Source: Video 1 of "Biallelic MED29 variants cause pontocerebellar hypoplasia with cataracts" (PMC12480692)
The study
The authors look for the genetic cause of a childhood brain disorder with a small cerebellum and pons in two siblings, and test a candidate gene, MED29, in zebrafish larvae and in mouse neurons and embryos. In zebrafish, the gene is knocked down with a morpholino injected at the one-cell stage, and larvae are scored for trunk movement after a light touch.

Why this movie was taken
It is the wild-type reference for the touch test; a companion movie shows MED29 morpholino larvae. Larvae are 6 days post fertilization and are touched lightly with a fine hairbrush. They are filmed under a dissecting stereoscope with a DP72 digital camera. The view is a single colour field with black bars at the sides; there is no fluorescent marker, and colours are those of the larvae and background. Embryos in the study were raised in PTU, which inhibits melanin formation. No clock or scale bar is seen in the frames supplied, and frame interval and playback speed are not stated.

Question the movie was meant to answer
How do wild-type larvae behave when touched lightly with a hairbrush?

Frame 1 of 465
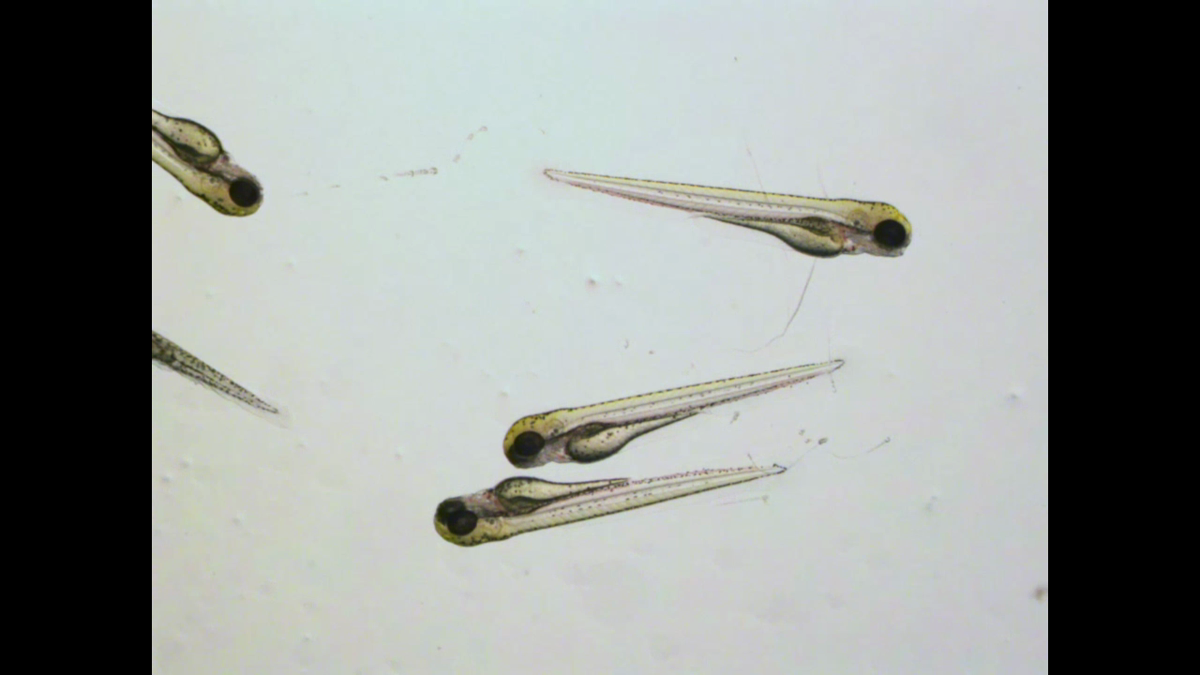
These wild-type zebrafish larvae carry a compact escape circuit, which the hairbrush is about to probe. From other work, touch excites sensory endings in the skin: trigeminal neurons serve the head, while Rohon-Beard cells and, increasingly by this age, dorsal root ganglion neurons serve the trunk. They drive hindbrain reticulospinal neurons, including the Mauthner cell, and spinal interneurons. Motor neurons then contract the trunk muscle of one side into a fast bend, usually away from the touch, followed by alternating swimming strokes. The cerebellum tunes movement and posture but is not needed to trigger this reflex, so the test reads the whole path from skin to muscle.

At present the circuit appears to be idle. No brush is in view, and the trunks are straight and sharply outlined, with no side bent, as expected of resting muscle, though one frame cannot prove stillness. Three whole larvae and two partial ones are visible; the whole ones lie on their flanks, so they are not actively holding an upright posture. No inflated swim bladder is obvious, which may contribute. Yolk still fills the belly and its tapering extension, so reserves remain. Dark eyes and rows of melanophores show that melanin synthesis was not fully blocked here.

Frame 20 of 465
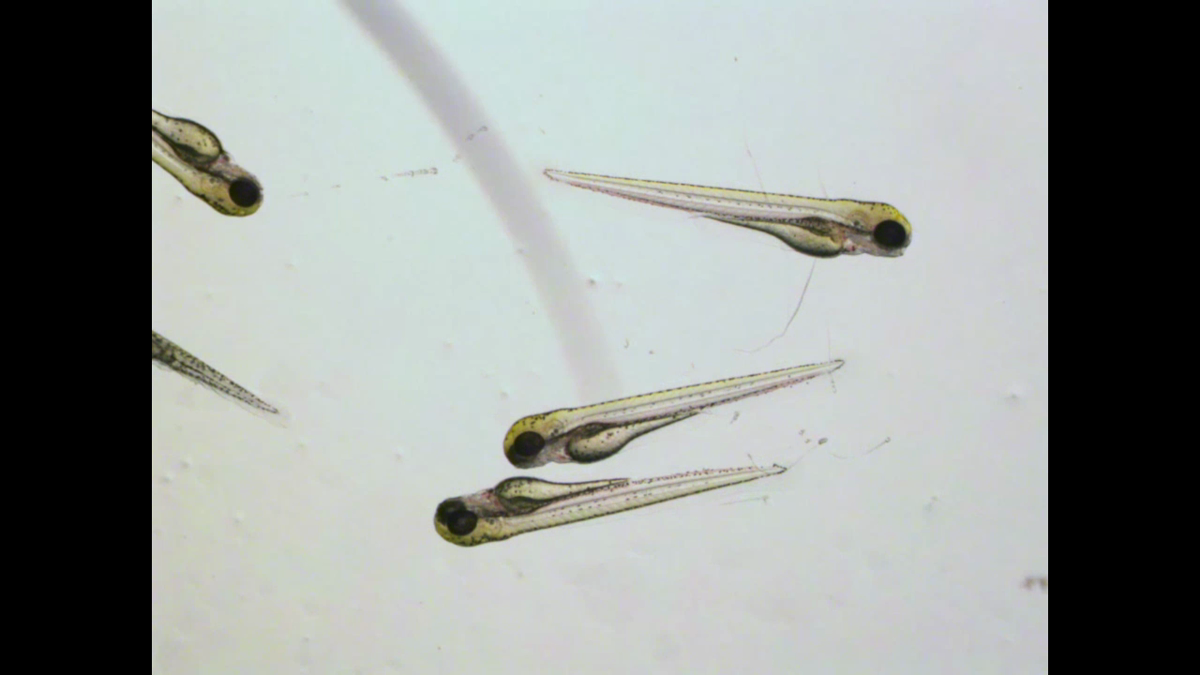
The escape circuit has not fired yet, even though the hair now reaches the paired larvae. It sweeps past the partly visible larvae, its tip comes close to the head of the lower larva of the pair, then ends beside the back of its neighbour, just behind the head. All five keep the same position and straight trunks, which strengthens the earlier reading that they are at rest.

The hair is blurred, so it probably lies outside the larvae's plane of focus, and contact cannot be confirmed. The simplest explanation is that skin sensory endings have not been pressed hard enough to recruit the hindbrain escape neurons; a weak touch below threshold is also possible. In other work, touch-evoked escapes begin within milliseconds to tens of milliseconds, so a delayed response to the earlier pass is unlikely. The moving hair could also stimulate the eyes or lateral line, but neither input triggers a visible bend here. This is therefore not evidence of a failed touch response.

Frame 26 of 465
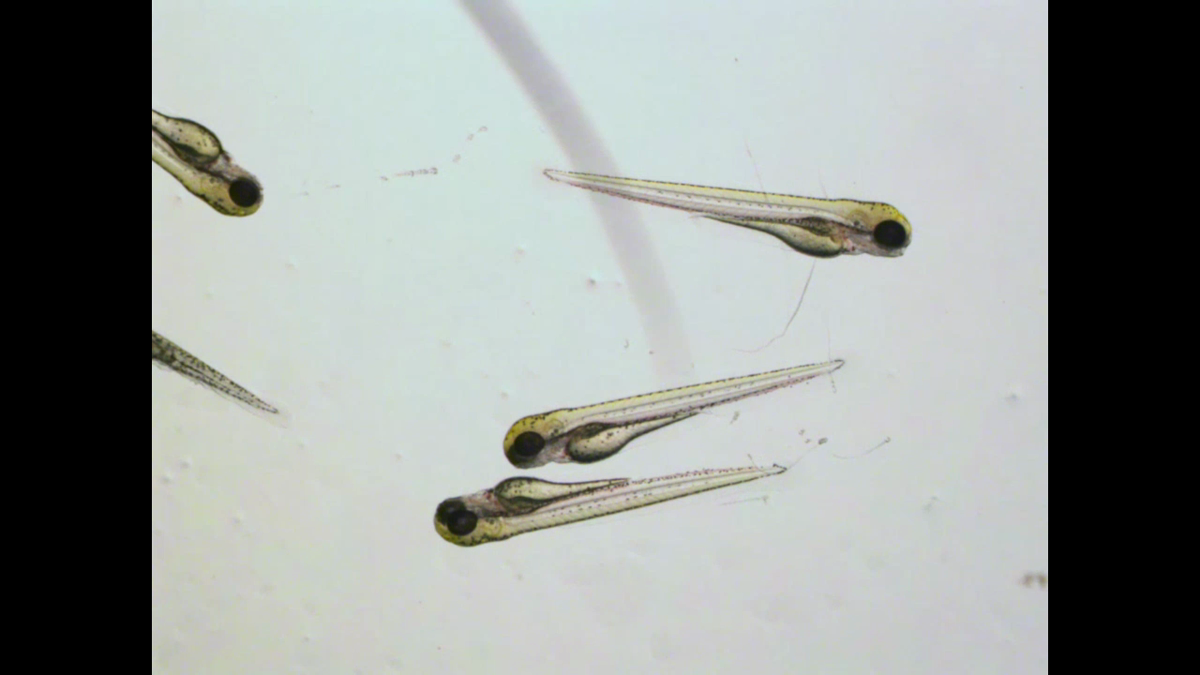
The larvae stay at rest, and the skin-to-muscle pathway still has no visible output. The hair sweeps over the tail of the solitary larva, yet that tail neither bends nor shifts, even passively. A flexible tail lying free in water should give a little when pushed, so the hair is probably passing above it without loading the skin. The tail's sharp outline beneath a blurred hair fits this. Over the pair, the tip has withdrawn slightly from the upper larva's back, and neither animal reacts.

This crossing is therefore best read as a near miss over the tail, where Rohon-Beard and dorsal root ganglion endings would detect touch. The passing hair may also stir water over the lateral line and cast a moving shadow, but any such input stays too weak to trigger a visible bend. The larvae's responsiveness to real contact remains untested.

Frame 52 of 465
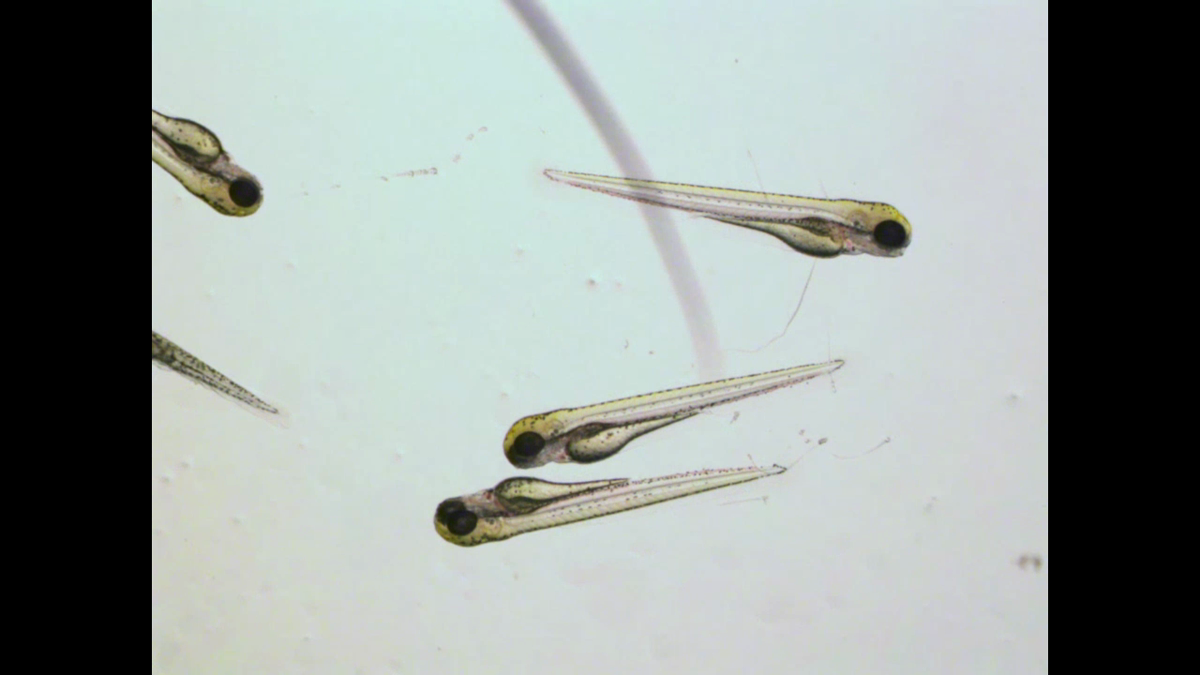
The larvae still make no visible motor response, so the escape circuit is at baseline while the stimulus comes closer. The hair becomes narrower and sharper and its tip settles near the back of the upper paired larva at mid-trunk, which suggests it is being lowered toward the larvae's focal plane. This supports the earlier near-miss reading: the hair still crosses the solitary larva's tail without pushing it, and the paired larva's back is not indented or displaced.

If the tip lands here, trunk sensory endings, rather than the trigeminal endings of the head, would probably be the first recruited. Until then, the approaching hair's shadow and any water movement are not enough to trigger a visible bend. None of the larvae makes a visible spontaneous swim either, so a bend that closely follows contact could more confidently be attributed to touch. Responsiveness itself remains untested.

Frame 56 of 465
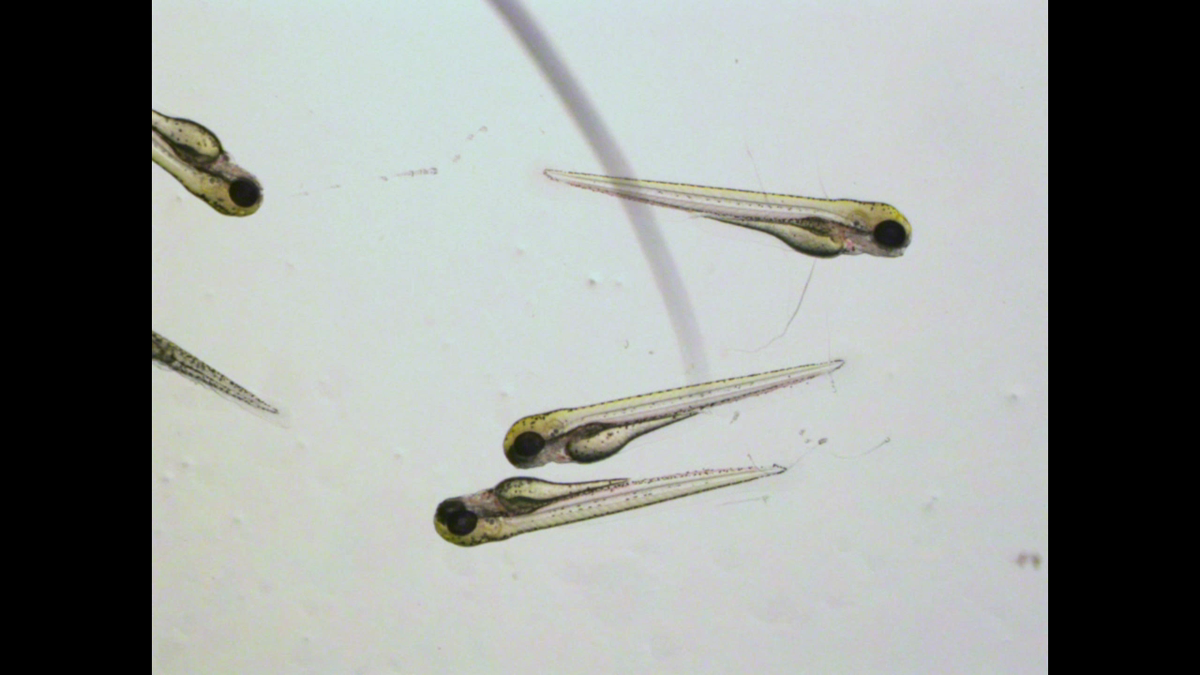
The larvae stay at rest, and the escape circuit still has no visible output. The hair shifts only slightly, its tip moving a little headward along the back of the upper paired larva, roughly level with the end of the yolk extension. That larva's back is neither dented nor pushed and its trunk stays straight, so the trunk touch endings have probably not been loaded enough to trigger the reflex, although a very light contact below threshold cannot be excluded.

The hair also slides tailward across the solitary larva without dragging its tail, which again favours passage above the skin. A shift in background tint affects the whole field and is probably a camera adjustment; if the light did change, no larva visibly responds to it. This short interval adds no evidence about touch sensitivity, only that the resting state persists with the hair very close.

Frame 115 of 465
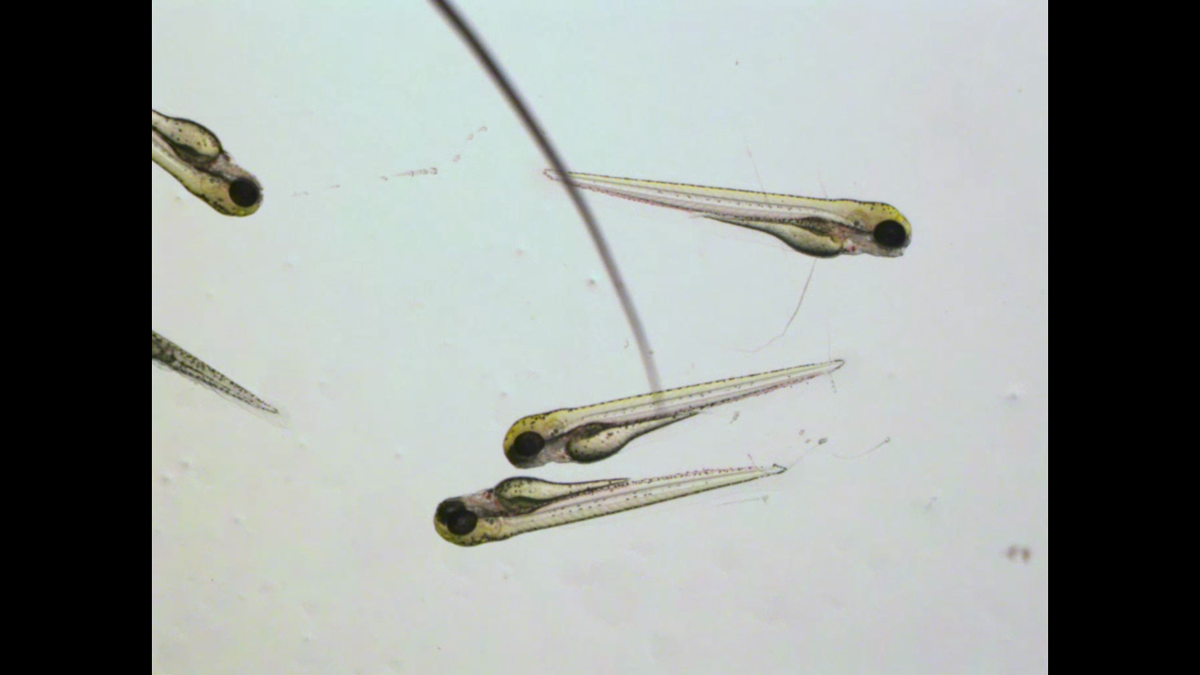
The larvae stay at rest, with no visible output from the escape circuit even though the hair now overlies the flank of the upper paired larva. The hair sharpens steadily, supporting the idea that it is being lowered toward the animals, and its tip moves from the back onto mid-trunk near the yolk extension. That trunk is neither dented, pushed nor bent, so light contact is possible but firm loading of the skin is unlikely.

The slow approach may matter: in mammalian skin, rapidly adapting touch afferents respond transiently to indentation (PMC9289451). If the larval trunk neurons behave similarly, which is a guess here, a gently settling hair would drive the escape pathway weakly. A thin object drawing near also makes a poor looming stimulus for the eyes.

The hair has also crossed almost to the solitary larva's tail tip without dragging it, again suggesting it lies above the skin. None of the larvae makes a visible spontaneous swim, so the baseline remains clean and responsiveness is still unproven.

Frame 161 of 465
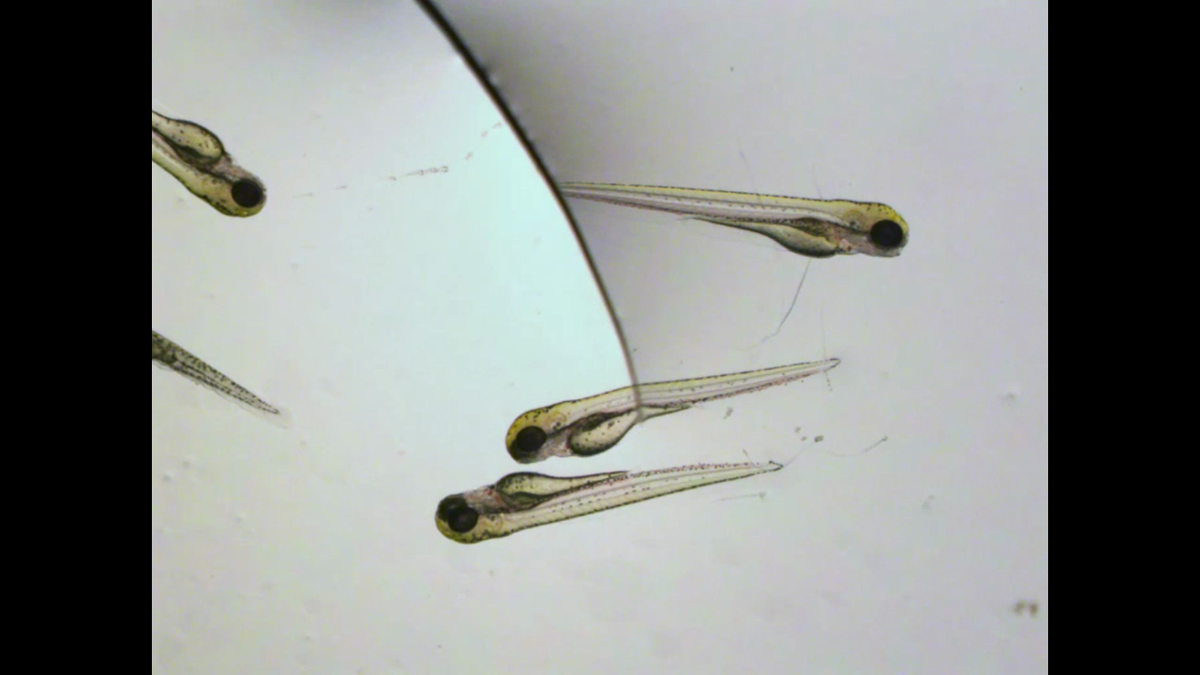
The escape circuit still gives no visible output, although the hair has now probably met the water surface. Its outline turns dark and crisp, with a bright zone on one side and shading on the other, as expected where a meniscus bends light. Earlier suggestions of light skin contact or stirred water now look unlikely, because the hair was probably still in air.

The same refraction probably explains why the solitary larva's tail tip vanishes at the hair and why the upper paired larva looks kinked at mid-trunk. The kink appears with the meniscus and then persists, whereas an active escape bend would quickly reverse into swimming, and neither larva changes position appreciably. Gentle pressing on the paired larva's trunk cannot be excluded.

Surface contact could send a small disturbance to hair cells of the lateral line and inner ear, but any such input does not visibly recruit the hindbrain escape neurons. Touch responsiveness remains untested.

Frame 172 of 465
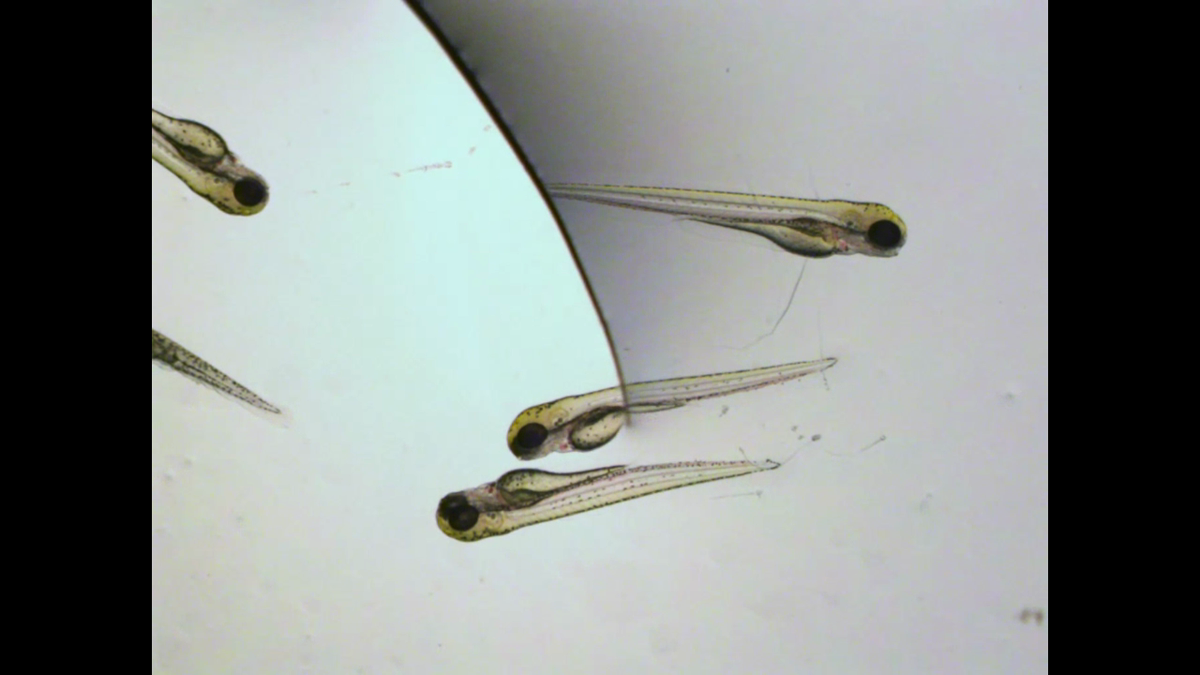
The larvae stay at rest, and the escape circuit still gives no visible output while the hair holds almost still and then shifts slightly headward over the upper paired larva. The apparent kink in that larva's trunk moves with the hair toward the yolk, and more of the solitary larva's tail comes into view as the hair slides off it. A muscle-driven bend would not follow the hair this way, so this strengthens the reading that the distortions come from the curved water surface.

The paired larva's head and tail tip keep nearly the same place, so its trunk is neither bent nor clearly pushed. The deeper shading suggests that the hair is pressing harder on the surface, but probably without enough force on the skin to recruit the trunk touch neurons. Very light contact remains possible. The sustained surface disturbance also triggers no visible swim through the lateral line or inner ear, and responsiveness to firm touch remains untested.

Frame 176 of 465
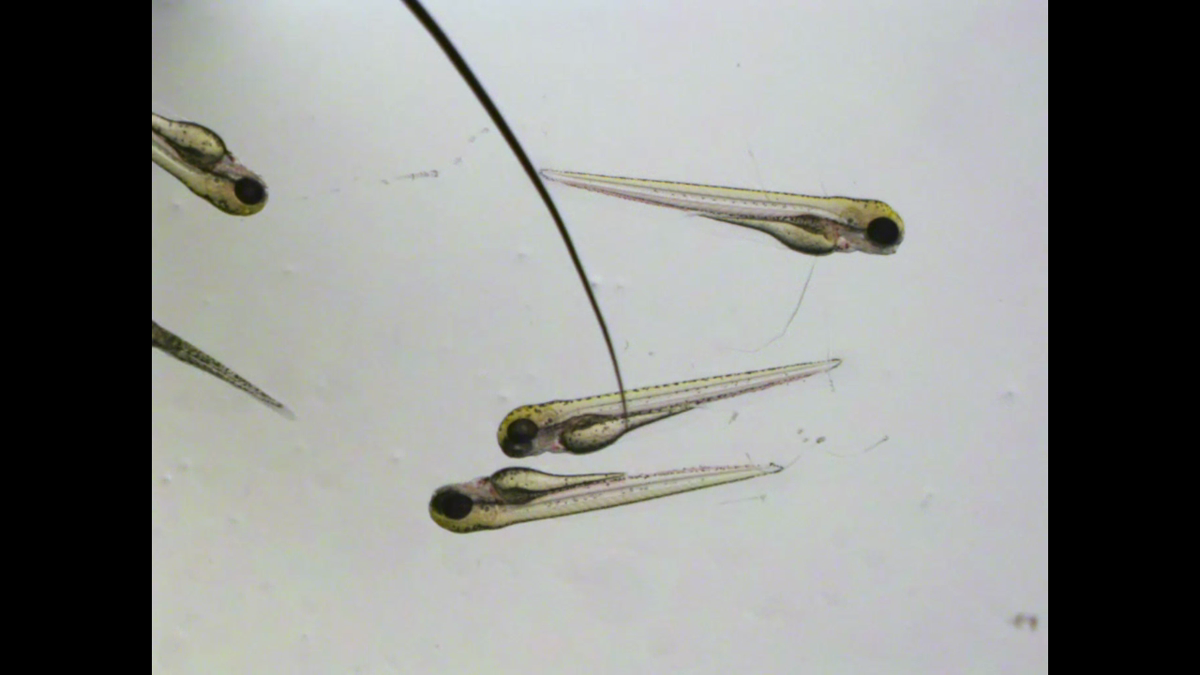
The larvae are still at rest, but the hair has probably just broken through the water surface, so skin touch is now possible. The bright and shaded zones vanish abruptly, and the upper paired larva's trunk instantly looks straight while the solitary larva's tail tip reappears intact. This confirms that the kink was refraction rather than muscle contraction.

The hair now crosses the upper paired larva's flank, ending where the yolk meets its extension, a region covered by trunk touch neurons. No dent or push shows that the skin is loaded. Both paired larvae show their eyes at slightly different angles, which could be loss of the refraction or a small passive roll in disturbed water; without a trunk bend, it is not an escape.

Surface rupture would be the most abrupt input so far to the lateral line and inner ear. No bend is visible yet, but it has only just happened, so a reaction in the following frames could come from either water motion or touch.

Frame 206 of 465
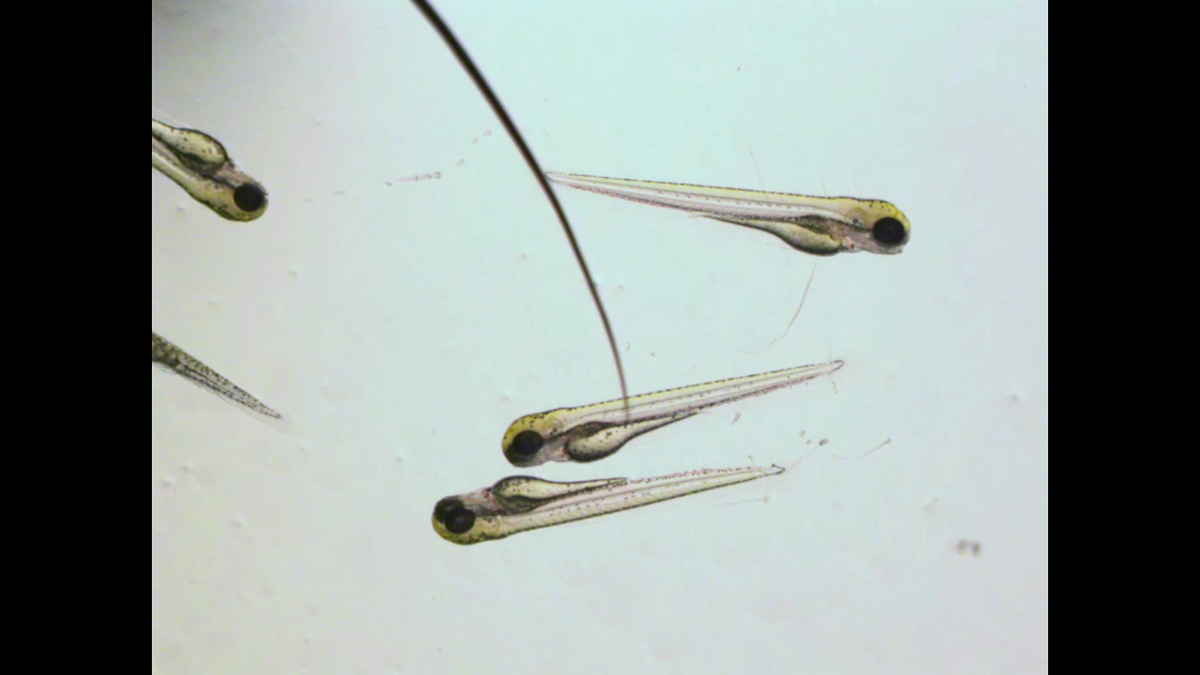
The escape circuit did not respond to the hair entering the water. An escape bend would normally be followed by swimming that carries a larva away, but every larva stays nearly in place with a straight trunk, so even a bend too brief to catch is unlikely. A response to the surface breaking would have been expected almost at once, so a later bend is better attributed to touch.

Both paired larvae instead pivot slightly at the head and roll, mostly early in the interval: the second eye of the lower larva emerges beside the first, while the two eyes of the upper one come to overlap. These changes continue after the refraction has gone, favouring the passive roll suggested earlier. The other larvae also drift a little, so settling water is the likely cause, although a small postural correction driven by the inner ear cannot be excluded.

The hair stays over the upper larva's flank without denting it, so any contact is probably too light or too steady to recruit trunk touch neurons strongly.

